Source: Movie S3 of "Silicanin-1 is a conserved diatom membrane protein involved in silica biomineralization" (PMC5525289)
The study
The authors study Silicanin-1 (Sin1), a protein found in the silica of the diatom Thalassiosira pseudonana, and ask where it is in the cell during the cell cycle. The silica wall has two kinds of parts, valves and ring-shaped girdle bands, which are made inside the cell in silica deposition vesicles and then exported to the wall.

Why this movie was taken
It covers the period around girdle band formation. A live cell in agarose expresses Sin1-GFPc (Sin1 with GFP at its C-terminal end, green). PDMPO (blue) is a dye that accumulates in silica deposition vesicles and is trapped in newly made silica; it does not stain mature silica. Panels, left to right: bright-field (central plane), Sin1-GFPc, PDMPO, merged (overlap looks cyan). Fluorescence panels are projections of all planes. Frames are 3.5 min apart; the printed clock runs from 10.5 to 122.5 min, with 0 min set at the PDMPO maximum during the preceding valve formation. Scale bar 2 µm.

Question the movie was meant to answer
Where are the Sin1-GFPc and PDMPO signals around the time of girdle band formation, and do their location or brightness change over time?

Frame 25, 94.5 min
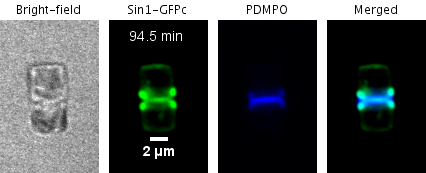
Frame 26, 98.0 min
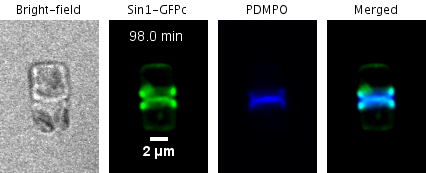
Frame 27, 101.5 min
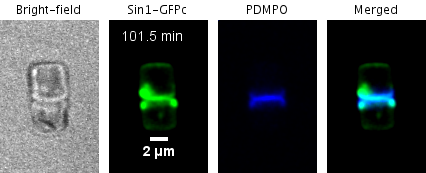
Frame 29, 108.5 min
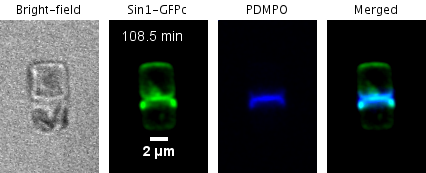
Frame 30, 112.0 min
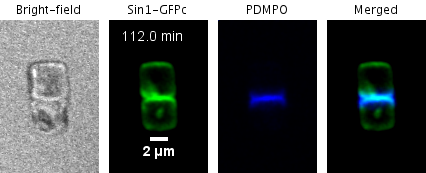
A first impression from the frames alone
Rim PDMPO drops in each daughter in the same interval as its own Sin1 ring breaks up. Seen: the PDMPO arms rise slowly to 98 min, then fall by about a quarter to a third in the first daughter at 101.5 min and in the sibling at 112 min, each with that daughter's Sin1 ring loss. The other daughter acts as an internal control against bleaching or focus. Established: PDMPO accumulates in acidic compartments and is trapped in new silica. Inference: the lost part is probably free dye in the SDV lumen, or dye dimmed by a pH change on opening, and the remainder is silica. In that case the drop could serve as an optical timestamp of girdle-band export and an estimate of the unbound fraction. In the first daughter the drop comes with the knot and before the outline rise, so lumen opening may precede arrival of Sin1 in distal membrane.

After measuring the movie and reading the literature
Dye dims when each new girdle band exports
In both daughters of one filmed diatom division, the silica dye at the new wall's rim drops suddenly in the same 3.5-minute step in which that daughter's Sin1 ring breaks up, about 10 minutes apart; why the dye dims was not tested.

What is not known comes first. This is two daughters of one cell. The cause of the dimming could not be tested: that would need a pH sensor, dye washout or raw data from more cells. Movie S1 is the same cell and Movie S2 has no PDMPO, so no independent repeat was possible.

When a diatom finishes a wall part, the compartment that made it opens to the outside. The first reader saw the silica dye PDMPO dim at each new rim as that daughter's Sin1 ring broke up. In 2 of 2 daughters it does. The upper rim lost 29% between 98.0 and 101.5 min while the lower gained 4%; the lower lost 23% between 108.5 and 112.0 min while the upper changed by 6%. The difference between sisters is about 13 and 7 times its usual variation. The lost signal is ring-shaped and lies where the Sin1 ring was. Focus, tilt or bleaching would not pick one sister at a time.

Dye and GFP share an emission filter, so leakage was tested. Subtracting it at the measured upper bound, and at twice that, leaves drops of 30-31% and 18-21%. Leakage adds something but is not the cause.

The best account is the authors' own for valves: near-neutral pH dims the dye, or untrapped dye escapes. Valve export in the same cell looks similar, though GFP clipping prevents the same correction there. Movement of silica into the clipped core is not excluded.

Some measurements go against a stronger reading. The lower drop is less clean: its front/back part falls little in the drop frame, it continues one frame more, and the lower-left corner partly recovers. An earlier stretch of Movie S1 shows no clear step. The lost share is 30-50% of the total corner signal, or 58-121% of the rise after 75 min, so no unbound fraction can be given, and the remainder is not shown to be girdle silica. The idea that the compartment opens before Sin1 reaches distal membrane holds in 1 of 2 daughters, by one frame.

The paper reports the PDMPO drop for valves, and GFP only for girdle bands (Fig. S8). Fig. 4c shows weaker arms afterwards and Fig. 5b a small unlabelled four-cell fall after 100 min. Fig. 3 is static. Of the other papers opened, the nearest image valve export or static girdle bands.

So the observation is real in this cell and is a known event seen at a second wall part, now separated between sisters.

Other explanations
1. GFP leakage as the whole cause, about 3%. For: same 525/30 filter. Against: at most 7-9 PDMPO units when GFP rose by 210+ (clipped) units; both drops survive subtraction at once and twice that rate; at the upper left PDMPO fell while displayed GFP rose 189 to 218. It may supply part of the drop: 7 of 40 units at the upper right, 4-6 of 18-44 in the lower corners.
2. Focus, tilt or bleaching, about 2%. Against: sister steady, tilt changes of 0.2-0.5 degrees, abrupt step.
3. Silica moving rather than dimming, about 15%. For: a girdle band is expected to move outward at export and the clipped core could hide arriving signal. Against: the unclipped upper flank fell too, 103 to 93, and no clear gain appears beside the loss. Not excluded.
4. pH versus free-dye loss: both fit; not separable.

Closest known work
- Nearest: PMC5525289 (source, opened): PDMPO drop at valve exocytosis with the same two explanations, and the staggered GFP loss of girdle rings. New here only: a PDMPO drop at girdle band export, resolved per sister.
- PMC9886994 (opened by passages): PDMPO, membrane dye and cryo-ET of valve exocytosis; no girdle PDMPO step in those passages.
- PMC5647440 (opened by passages): forming girdle band with TpSAP3-GFP beside a mature band keeping PDMPO without GFP; static, no intensity drop.
- PMC6599040 and PMC3483172 (opened; word search, no match).
- The source's references 26 and 28 on PDMPO and pH were not opened.

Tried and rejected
- Movie S1 as independent repeat: same pixels.
- Earlier girdle event in S1 (-213 to -94 min): equatorial PDMPO 15-23 units, no clear step when GFP spots go. It does not support the finding; too dim to refute it.
- Valve core as focus/bleach reference: clipped.
- Unbound-dye fraction: 30-50%, 46-57% or 58-121% depending on baseline and correction.
- Lumen opening before membrane Sin1: 1 of 2 daughters.
- Seven literature searches: no girdle PDMPO drop seen in the titles and abstracts returned; open PMC only.

